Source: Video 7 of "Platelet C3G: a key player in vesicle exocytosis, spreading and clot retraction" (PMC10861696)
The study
The authors ask whether C3G, a protein that activates the small GTPase Rap1, has a role in vesicle release. They work mainly with mouse platelets, and also with PC12 cells carrying altered C3G levels.

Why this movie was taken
It belongs to the live imaging of vesicles in PC12 cells by TIRF microscopy, which shows only a thin layer next to the cover glass. By file number it should be a cell with C3G silenced by shRNA (shC3G), to be compared with a control shRNA cell (shCT). Red should be NPY-tdOrange, a cargo marker of dense-core vesicles. Cells were stimulated with 56 mM KCl at 37 °C. Methods give one image every 0.3 s; this file has 41 frames in a single panel, with no printed clock or scale bar. Unsure: the text cites nine videos but only eight AVI files are listed, and there are no captions, so it could be the shCT cell, or a cell with VAMP2-pHmScarlet, a pH-sensitive red vesicle membrane marker.

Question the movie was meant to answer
What happens to the position, number and brightness of the labelled vesicles over time in the stimulated cell?

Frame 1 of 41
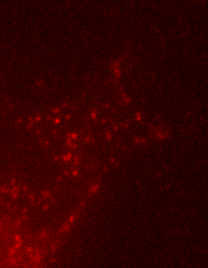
This is part of a PC12 cell, a neuroendocrine cell that stores peptides and catecholamines in dense-core vesicles. These travel on microtubules and actin to the plasma membrane, where they dock and are primed by SNARE proteins. High KCl depolarizes the membrane and opens voltage-gated calcium channels, and the calcium entry triggers fusion through synaptotagmin. C3G loads Rap1 with GTP, and the experiment asks whether losing it changes how vesicles reach, hold at or fuse with the membrane. The label is probably NPY-tdOrange cargo in an shC3G cell, though neither is certain.

At the start, the cell holds several dozen labelled vesicles within the thin layer beside the glass, so a pool already lies near its basal membrane. Some are compact and bright; others are faint or merge into clusters too close to resolve. The brightness differences could reflect cargo load or distance from the membrane. Vesicles scatter through the adherent footprint and line one oblique margin, while diffuse signal thickens toward one corner, probably the cell body with deeper vesicles or Golgi cargo. One frame cannot show which vesicles are docked, or whether KCl has already arrived; persistence, movement and sudden loss will have to tell.

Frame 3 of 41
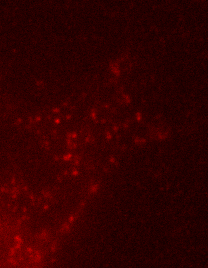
Most of the vesicles stay where they were, as expected for dense-core vesicles held near the plasma membrane by tethers, docking proteins or the cortical actin mesh. Over two frame intervals, about 0.6 s if the file keeps the original rate, the brightest compact vesicles and those along the oblique margin keep their places relative to one another. Freely diffusing vesicles would probably have shifted visibly, so confinement fits better, though this brief stillness cannot separate docking from caging in actin.

Small changes appear within the crowded groups toward the presumed cell body, where some vesicles blur or dim while a neighbour sharpens slightly. Short jitter toward or away from the membrane could explain this, but so could noise. Many vesicles also dim slightly together, which suggests bleaching more than synchronized release. No vesicle shows a clear flash, spreading cloud or abrupt loss, so there is no convincing fusion yet.

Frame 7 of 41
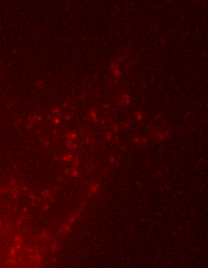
The vesicle pool stays confined: over about 1.2 s at the stated rate, nearly all the vesicles hold their positions, including the brightest compact one, so the tethering or actin caging inferred earlier now covers a longer window. Near the outer edge of the scattered group, a short bar of signal resolves into two spots as the signal between them clears; the spots themselves barely shift, so these are most simply two neighbouring caged vesicles rather than one dividing.

Along the oblique margin, one vesicle loses nearly half its brightness, more than the pool does, while its neighbour toward the cell body becomes a little more distinct. With no flash or cloud, a small retreat from the membrane, where TIRF excitation falls steeply, is most likely, though slow cargo leakage remains possible.

Near the presumed cell body, two vesicle-sized spots light up at frame 4 only. Fusion with release inside one frame, or a vesicle passing quickly through the excited layer, could do this. A similar one-frame spot appears far outside the cell at frame 5, so drifting material is equally likely. The cell shows no clear release yet, and whether KCl has arrived is still unknown.

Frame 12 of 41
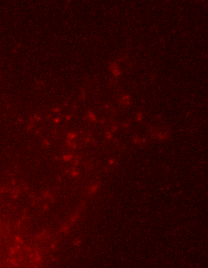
One vesicle brightens strongly while the pool around it stays caged and dims slightly over another 1.5 s. The isolated vesicle just inside the oblique margin shifts by less than its own apparent width around frames 8–9, then holds its new place, more compact and about 40–50% brighter above its surroundings by frame 11. A tether or cortical actin cage letting it settle closer to the membrane fits. A fusion pore neutralizing its lumen is also possible: pH-sensitive labels brighten this way, and td-mOrange2, probably the tag meant by tdOrange, rises about 1.6-fold in NPY granules when their lumen is neutralized [PMC4474633]. No cloud or loss follows yet. In the central cluster, two neighbouring vesicles blur into one patch without an abrupt loss.

Several faint vesicles near the presumed cell body fade gradually over successive frames, as expected from bleaching or slight retreat from the membrane; slow cargo loss cannot be excluded.

The one abrupt change is a spot, rather broader than a single vesicle, appearing just outside the oblique margin only in the latest frame. It could be a vesicle arriving in a thin edge of the cell, a fusion-related brightening, or material outside the cell. Whether it persists, spreads or disappears will decide.

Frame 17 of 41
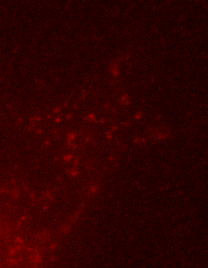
The isolated vesicle just inside the oblique margin, which had brightened and settled, now dims and leaves its place, while most of the others stay caged. After about frame 15 it moves roughly its own apparent width in 0.6 s, away from the presumed cell body and slightly inward. Over the whole interval it loses nearly half its signal, more than the brightest compact vesicle does, but remains a distinct spot. Loss of a tether, with a move to a slightly deeper position, fits best. Brightening followed by slow dimming is also what cavicapture looks like in stimulated PC12 cells, when a pore opens, reseals and the vesicle re-acidifies [PMC4661413], so a transient pore cannot be excluded. Full release is unlikely because the vesicle is still there. The more diffuse signal along the margin toward the cell body also weakens, without abrupt loss.

The spot outside the margin was gone by frame 14 without a clear spreading cloud, so it was not a stable arrival; a brief fusion or drifting material remains possible.

Elsewhere, one central cluster broadens sideways, probably as its vesicles shift within their cages. A small spot appears near the presumed cell body only in the latest frame, so whether it is an arriving vesicle is untested.

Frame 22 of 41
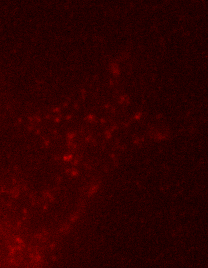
A vesicle near the presumed cell body makes the sharpest appearance and loss so far, while the rest of the pool holds its layout. The small spot noted earlier was real: it peaks at frames 18–19, dims at frame 20 and is gone at frame 21, about 1.2 s in all. A flash with quick loss is how a fusing vesicle can look, so this is a candidate release. No spreading cloud is resolved, however, and as the spot vanishes another grows a short distance away, at a place that held a vesicle at the start. One vesicle hopping along the membrane would explain both, as would two separate visits.

In the central group, a blurred patch brightens from about frame 20 and sharpens into two adjoining lobes, one of them nearly doubling above its surroundings while its neighbours do not. The same two vesicles were separable at the start, so most likely one or both have moved closer to the membrane; a pore neutralizing the lumen could also do this, but nothing is lost yet.

The isolated vesicle inside the oblique margin finishes its move by frame 20 and then stays put, dimmer, as if caught in a new and slightly deeper cage. Along the margin itself, signal gathers into slightly clearer patches, probably through local vesicle rearrangement.

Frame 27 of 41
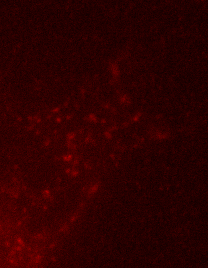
A vesicle near the presumed cell body now comes into the membrane-proximal layer while most of the pool stays caged. Where there had been only a diffuse patch, faint through about frame 25, signal gathers over the last two frames into a compact bright spot. A vesicle approaching the membrane fits best. Fusion-pore opening could also brighten a pH-sensitive label, so the coming frames must show whether it stays, spreads or vanishes.

The two-lobed central patch persists, but the lobe that had brightened most drops by about a third around frame 25. A vesicle moving closer and back fits, as does a pore that opened briefly and resealed; the remaining signal argues against full cargo release. Nearby, toward the oblique margin, a faint companion sharpens from about frame 25 until two vesicles are distinct.

On the outer side of the group, a compact vesicle becomes elongated and slides slightly inward along a faint line of spots, possibly guided by a cytoskeletal track. Close by, the pair of neighbours that had separated early in the movie shifts and weakens, and by frames 26–27 the one nearer the group is reduced to a trace. It fades over about 1.5 s with no flash, so retreat from the membrane is likelier than release. No vesicle shows a spreading cloud followed by abrupt loss.

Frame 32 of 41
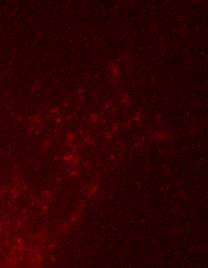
Vesicles keep moving in and out of the membrane-proximal layer on a sub-second to second scale, while the pool as a whole stays caged. The vesicle that had just appeared near the presumed cell body does not hold: its compact signal falls back to a diffuse patch over two frames, by frame 29, then partly recovers by frames 31–32. That recovery argues against full cargo release and for a vesicle bobbing in depth, although a second vesicle could have taken its place. A close neighbour sharpens from about frame 29 and stays distinct.

In the central group, the faint companion that had recently become distinct fades over frames 29–30 to a trace, while the vesicle beside it persists. With no flash or cloud, retreat from the membrane fits best, but quiet cargo loss is possible. The two-lobed patch stays bright, its lobes blending, probably as caged vesicles shift together.

The isolated vesicle just inside the oblique margin, which had moved and dimmed, becomes compact and brighter again by frames 31–32 almost where it had settled. It had kept its cargo, then, and has probably come back toward the membrane; whether it docks is untested. Two vesicle-sized spots inside the footprint appear at frame 31 only, too brief to tell fusion from a passing vesicle or noise.

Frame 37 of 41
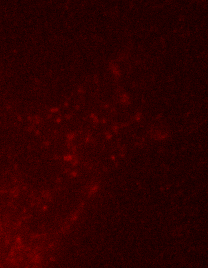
The pool stays caged for another 1.5 s, and two vesicles that had recently approached the membrane now behave differently. Near the presumed cell body, the vesicle that had partly recovered loses its compact signal around frame 34 and remains a diffuse patch through frame 37. The vesicle has most likely withdrawn from the membrane without docking stably, though slow cargo loss could look similar. Its close neighbour dims slightly around frame 35 but recovers.

The isolated vesicle just inside the oblique margin dims by about a quarter over frames 33–35, then regains its compact signal by frame 37, almost in place. Recovery at the same site argues against full cargo release and fits a loosely tethered vesicle moving in depth, although a pore that opens and reseals could also change the brightness of a pH-sensitive label.

The two-lobed central vesicles persist, their lobes separating again from frame 33, as expected for neighbours jostling within cages. No spreading cloud marks full fusion, and net loss from the pool is small.

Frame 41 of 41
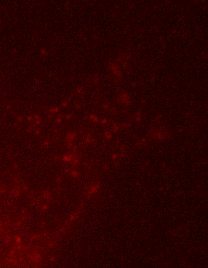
The pool ends the movie much as it began, caged near the basal membrane, with single vesicles still changing depth in the thin excited layer. Well beyond the scattered group, where the cell's diffuse signal has almost faded to background, a vesicle-sized spot appears at frame 39 at full brightness and stays in place through frame 41. It could be a vesicle reaching the membrane in a thin part of the cell, a fusion brightening of a pH-sensitive label, or material landing on the glass; 0.6 s is too short to show docking.

At the group's edge, a blurred cluster resolves into separate vesicles from frame 38, probably as they shift within their cages. Far from the presumed cell body, a patch brightens over frames 38–39 and then returns to its earlier level, which favours a brief approach to the membrane or a transient pore over lasting release. One of the two adjoining central vesicles loses nearly half its signal over the last four frames without a flash, most simply by retreating.

Across 41 frames, vesicles mostly hold position; a typical one loses about a third of its brightness, and no full fusion is convincing. Without a matched control or a known KCl time, this cannot be assigned to C3G loss.

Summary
PC12 cells keep dense-core vesicles near the plasma membrane, where tethers, actin and SNARE proteins prepare them for calcium-triggered fusion. Here a membrane-proximal pool of several dozen vesicles, probably carrying NPY-tdOrange, stayed mostly in place for about 12 s (41 frames at the stated 0.3 s).

From 0 to 1.8 s (frames 1–7), the vesicles held their layout with only local shifts. An isolated vesicle inside the oblique margin brightened to 3 s (frame 11), then dimmed and moved a little over its own width by 5.7 s (frame 20), where it stayed. Near the presumed cell body a spot flashed up at 4.8 s and was gone by 6.0 s (frames 17–21). Around 5.7–6.3 s (frames 20–22), two adjoining central vesicles brightened, then fell back. From about 6 to 11 s, other vesicles brightened, dimmed and partly recovered, most likely by moving in depth. A new spot appeared beyond the group at 11.4 s (frame 39). The whole pool dimmed by about a third, more than half of that in the first 3 s, probably mostly through bleaching. No full fusion was convincing.

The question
The movie answers this partly. Position: most vesicles stayed caged; about four fifths of the sites bright at the start still had a vesicle within one spot width at the end (compare frames 1, 7, 22, 32 and 41). Number: resolved spots fell only from about 80 to a little over 70, as expected from dimming alone; individual vesicles appeared or faded, and overlap prevents an exact count. Brightness: a typical vesicle kept about 70% of its signal, while a few brightened temporarily (frames 8–12, 17–20, 20–24 and 31–32).

Release is uncertain. In PC12 cells given 56 mM KCl, most fusions come within a minute, mainly from resident vesicles, and show brightening then slow dimming as the pore reseals [PMC4661413]. NPY-td-mOrange2, probably this tag, also brightens when the vesicle lumen is neutralized [PMC4474633]. The transients at frames 8–17, 17–20 and 20–25 are therefore candidates, but approach and retreat explain them equally well, and no spreading cloud was seen. Spots lasting one frame (frames 4 and 31) cannot be judged. The uncertain genotype, label and KCl time, with no matched control, mean the movie cannot show what C3G does to release.

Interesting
1. One vesicle near the oblique margin can be followed throughout: it brightened about 1.5-fold, dimmed, moved a little over one spot width, weakened, then recovered in place (frames 7–37). Loose tethering with movement in depth, or a pore that opened and resealed, could do this. Confidence: high for the sequence, low for cause. Test: two-angle TIRF with an extracellular pH or quencher switch.

2. Vesicles dimmed unequally. The brightest compact vesicle and one of the two adjoining central vesicles each ended at about a third of their starting signal, while the other central vesicle, right beside it, kept most of its own. Differences in depth or slow cargo leakage could explain this beyond bleaching. Confidence: high for the difference, low for cause. Test: alternate TIRF and widefield, with an unstimulated control.

3. Several vesicles lie along a faint oblique strand in the outer part of the group from the start, and the outermost slides slightly inward along it and back (frames 20–35). This could be a microtubule or actin track, or chance alignment. Confidence: moderate for the movement, low for a track. Test: co-image tubulin and F-actin, then apply nocodazole or latrunculin.

